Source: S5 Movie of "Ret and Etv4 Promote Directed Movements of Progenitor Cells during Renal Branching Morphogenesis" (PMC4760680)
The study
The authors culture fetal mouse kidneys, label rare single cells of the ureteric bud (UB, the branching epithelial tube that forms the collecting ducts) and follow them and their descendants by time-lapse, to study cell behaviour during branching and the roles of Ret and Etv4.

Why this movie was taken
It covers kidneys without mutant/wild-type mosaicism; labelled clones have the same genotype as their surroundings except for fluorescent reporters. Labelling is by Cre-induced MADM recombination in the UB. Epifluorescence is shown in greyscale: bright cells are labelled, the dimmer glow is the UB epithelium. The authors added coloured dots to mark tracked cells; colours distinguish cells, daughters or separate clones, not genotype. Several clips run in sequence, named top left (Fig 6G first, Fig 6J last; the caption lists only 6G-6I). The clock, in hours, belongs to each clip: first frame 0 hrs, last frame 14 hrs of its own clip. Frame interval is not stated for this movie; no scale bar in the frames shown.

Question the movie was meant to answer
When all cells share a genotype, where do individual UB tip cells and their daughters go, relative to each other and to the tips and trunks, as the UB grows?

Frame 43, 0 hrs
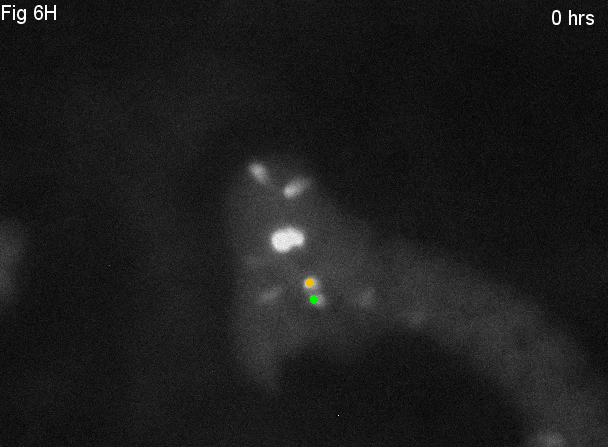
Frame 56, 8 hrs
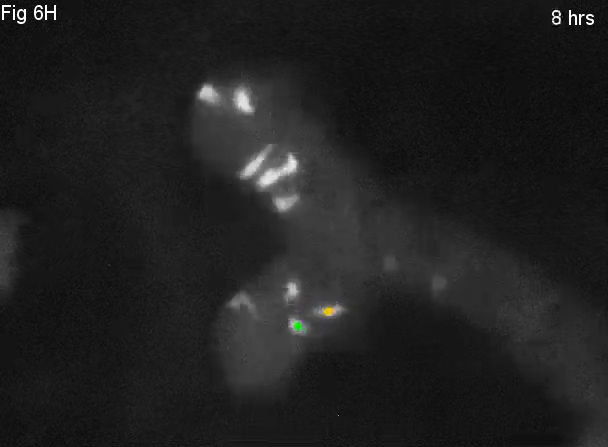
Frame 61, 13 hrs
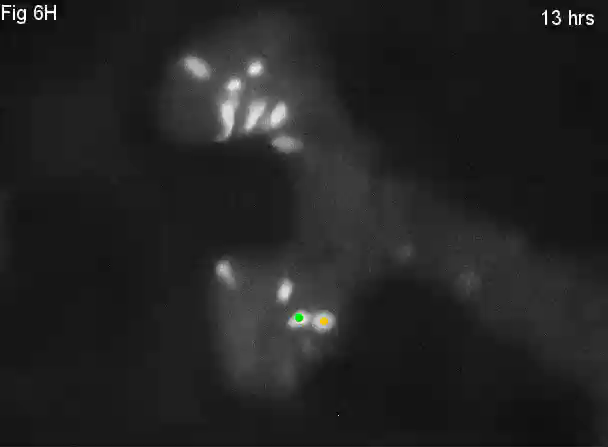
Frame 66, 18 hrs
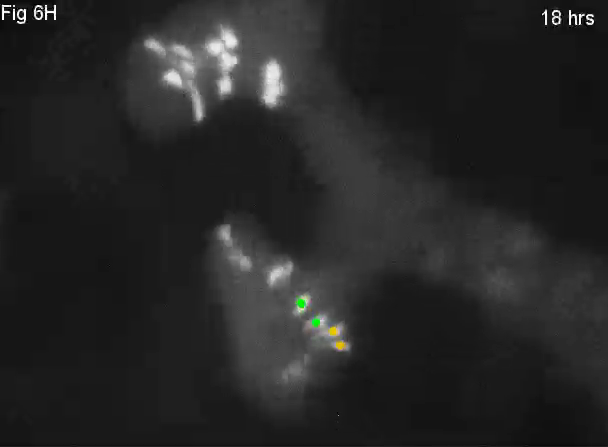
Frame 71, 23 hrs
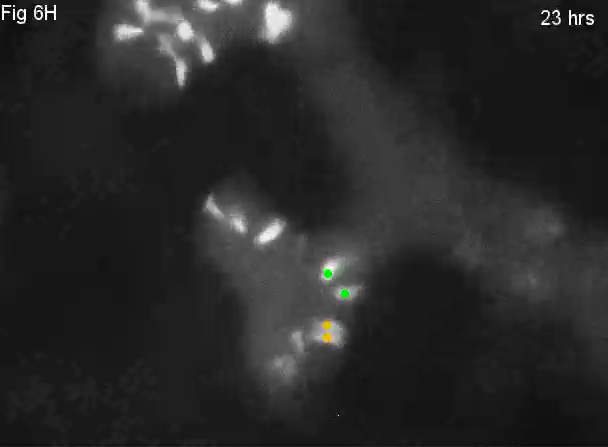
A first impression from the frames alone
Separation and reunion of two cells may be cell-body movement along the wall-to-lumen axis, not neighbour exchange. The two tracked cells touch at 0-2 hrs and are clearly apart by 6-10 hrs. They are together again at 13 hrs, just before both divide. While apart, the trunkward cell is drawn out along roughly the line joining it to its partner. It then rounds abruptly and draws toward the partner. Inference: its body may have travelled toward the wall and back to the lumen before mitosis, as in interkinetic nuclear migration of pseudostratified epithelia. The cell need not have changed neighbours at all. If so, distances between bright bodies overstate cell rearrangement in all four clips.

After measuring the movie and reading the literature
Two sister cells part, then meet before dividing
In a growing mouse kidney tube, one of two newly born sister cells stretches away and pulls back beside its sister for a single hourly frame as it divides, probably because cells here are known to divide at the tube's inner surface, though this one case does not show that directly and does not explain why the pair also swap places.

The first reader noticed that two labelled cells in clip 6H touch, part and touch again just before dividing, and suggested that a cell body crossed the wall rather than changed neighbours. The tests this needs (lumen, basal contacts, nuclear depth) cannot be made in this movie. The one depth test possible, distance to the outline, did not support it: 19 px at 12 h, 18 px at 13 h, in a test blurred by the cell's own glow.

The observation itself holds, for one pair. At one frame per hour, the marked bodies lie 15-18 px apart at 0-3 h, 32-49 px at 5-12 h, 25 px at 13 h and 37 px at 14 h. At about 0.65 um per px, my estimate from the Fig 6H bar, the peak is about 32 um. One of the two cells makes the excursion. It is up to 36 px long, close to the line joining the pair. At 13 h it is round, lies in the inner third of its former length and has moved against its neighbours. At 14 h it is two cells, one within 4 px of the parent's place and the other 23 px away. The reunion is one frame of mitotic rounding.

The likeliest account is ordinary for this tissue: tip cells are described as dividing via the lumen, one daughter staying and the other landing one to three cells away. Contact to division takes 14-15 h, the modal tip cycle. Of four mitoses compared, three shift inward by some measure, but only one (S4, 6 to 17 px) against an independent outline. In 6J one cell shifts and its neighbour does not, 33 then 32 px. One compact bright cell in S4 sits at the edge without clearly dividing.

The larger claims are not supported. The pair axis turns 203 degrees in the image, only about 12 of them in 5-12 h; some may be the ampulla turning. The subclones end 68 px apart with order reversed, and the partner stays compact. Crossing the wall could explain the excursion of this cell, not the swap, and nothing here extends it to all four clips.

The paper reports these sisters as orbiting by more than 180 degrees. Its figure skips 13 h, so the rounding is seen only in the movie. Lumenal mitosis in the bud and interkinetic movement in the ureter are already in print; the 2013 bud paper could not be opened. This is a new case of a known kind, and a modest caution about short distances. Membranes and nuclei imaged every few minutes would settle it.

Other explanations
(1) In-plane migration or orbiting with neighbour exchange (authors' account). For: 203 deg net turn, order reversed by 26 h, outline distance unchanged at 13 h, green compact while yellow's outer end is about 65 px (about 42 um) from it at 10 h, which suggests separate basal feet. Against as cause of 4-13 h: about 12 deg of turning in 5-12 h, one-frame reunion exactly at rounding, daughters out again next frame. About 20% as main cause of 4-13 h; most likely for the net position swap.
(2) Mitotic rounding alone: a long cell collapsing onto its inner end, with no earlier outward movement. For: the 13 h body lies within its former inner third and outline distance does not change. Against as a full account: yellow starts compact beside green and its centre moves outward over 4-10 h. About 10%, though it is part of the best explanation.
(3) Tissue growth or rotation of the ampulla carrying the cells apart. For: neighbours also turn and the outline reshapes at 0-4 h. Against: cannot give an abrupt one-frame return. May contribute to the 0-4 h turn. Under 5% for the reunion.
(4) Focus, display or dot-placement artefact. Dots sit on real bodies in the frames viewed, and the fluorescent body itself moves. Projection remains a real limit: green may lie on the upper or lower wall. Under 5% as a full account.

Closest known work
Nearest opened: PMC4760680 (source). Same tissue and movie; reports MACD and the >180 deg orbit. What is left as new is only the reading of the 4-13 h separation in one 6H cell as movement across the wall, and the 13 h frame omitted from the figure.
PMC3926506 (Packard 2013, 'Luminal mitosis drives epithelial cell dispersal within the branching ureteric bud'; tried, not in the open collection): the direct precedent as described by the source paper. Since I could not read it, it may already describe the whole excursion.
PMC6957215 (opened): a modelling paper whose text says interkinetic movement and apical mitosis are seen in the ureter by E14; it cites Motoya 2016 and Yamada 2013 on ureteric epithelium, which I did not read. Related epithelium, not stated for UB tips.
PMC5702049 (opened): intestinal organoids; interkinetic migration, basal tether, daughters separating after mitosis. Same logic, different organ.
PMC12699178 (opened in part): UB tip cell shapes in 3D; states that tip cells are motile and undergo luminal mitosis.

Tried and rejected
- Edge distance along the joining line: no outline crossing at 0-5 h, and biased by the cell's own light.
- Nearest-edge distance: first attempt invalid (dots punched holes in the mask). Redone: 19 px at 12 h, 18 px at 13 h, so no inward movement shown in 6H. A similar measure did find it in S4 4A (6 to 17 px), where the outline is in another channel. The 6H null is weak but counts against.
- 6J yellow: rounded at frame 123 without inward shift, 33 then 32 px. Against. In 6J the reference is the mean of the marked cells, not a lumen.
- S4 4A frame 15: compact, bright, 4 px from edge, no clear division. Against using rounding as depth.
- S4 4B red and green divisions: not cleanly radial, not counted.
- Body segmentation at 13-15 h merges yellow and green, so dot positions were used.
- All four clips mainly showing depth movement: rejected. In 6J daughters reach 69-72 px apart from a 12 px contact while spreading round the tip. 6G and 6I were not measured for depth.
- Not run: membrane or nuclear depth (no such channel); systematic scoring of S1-S3.

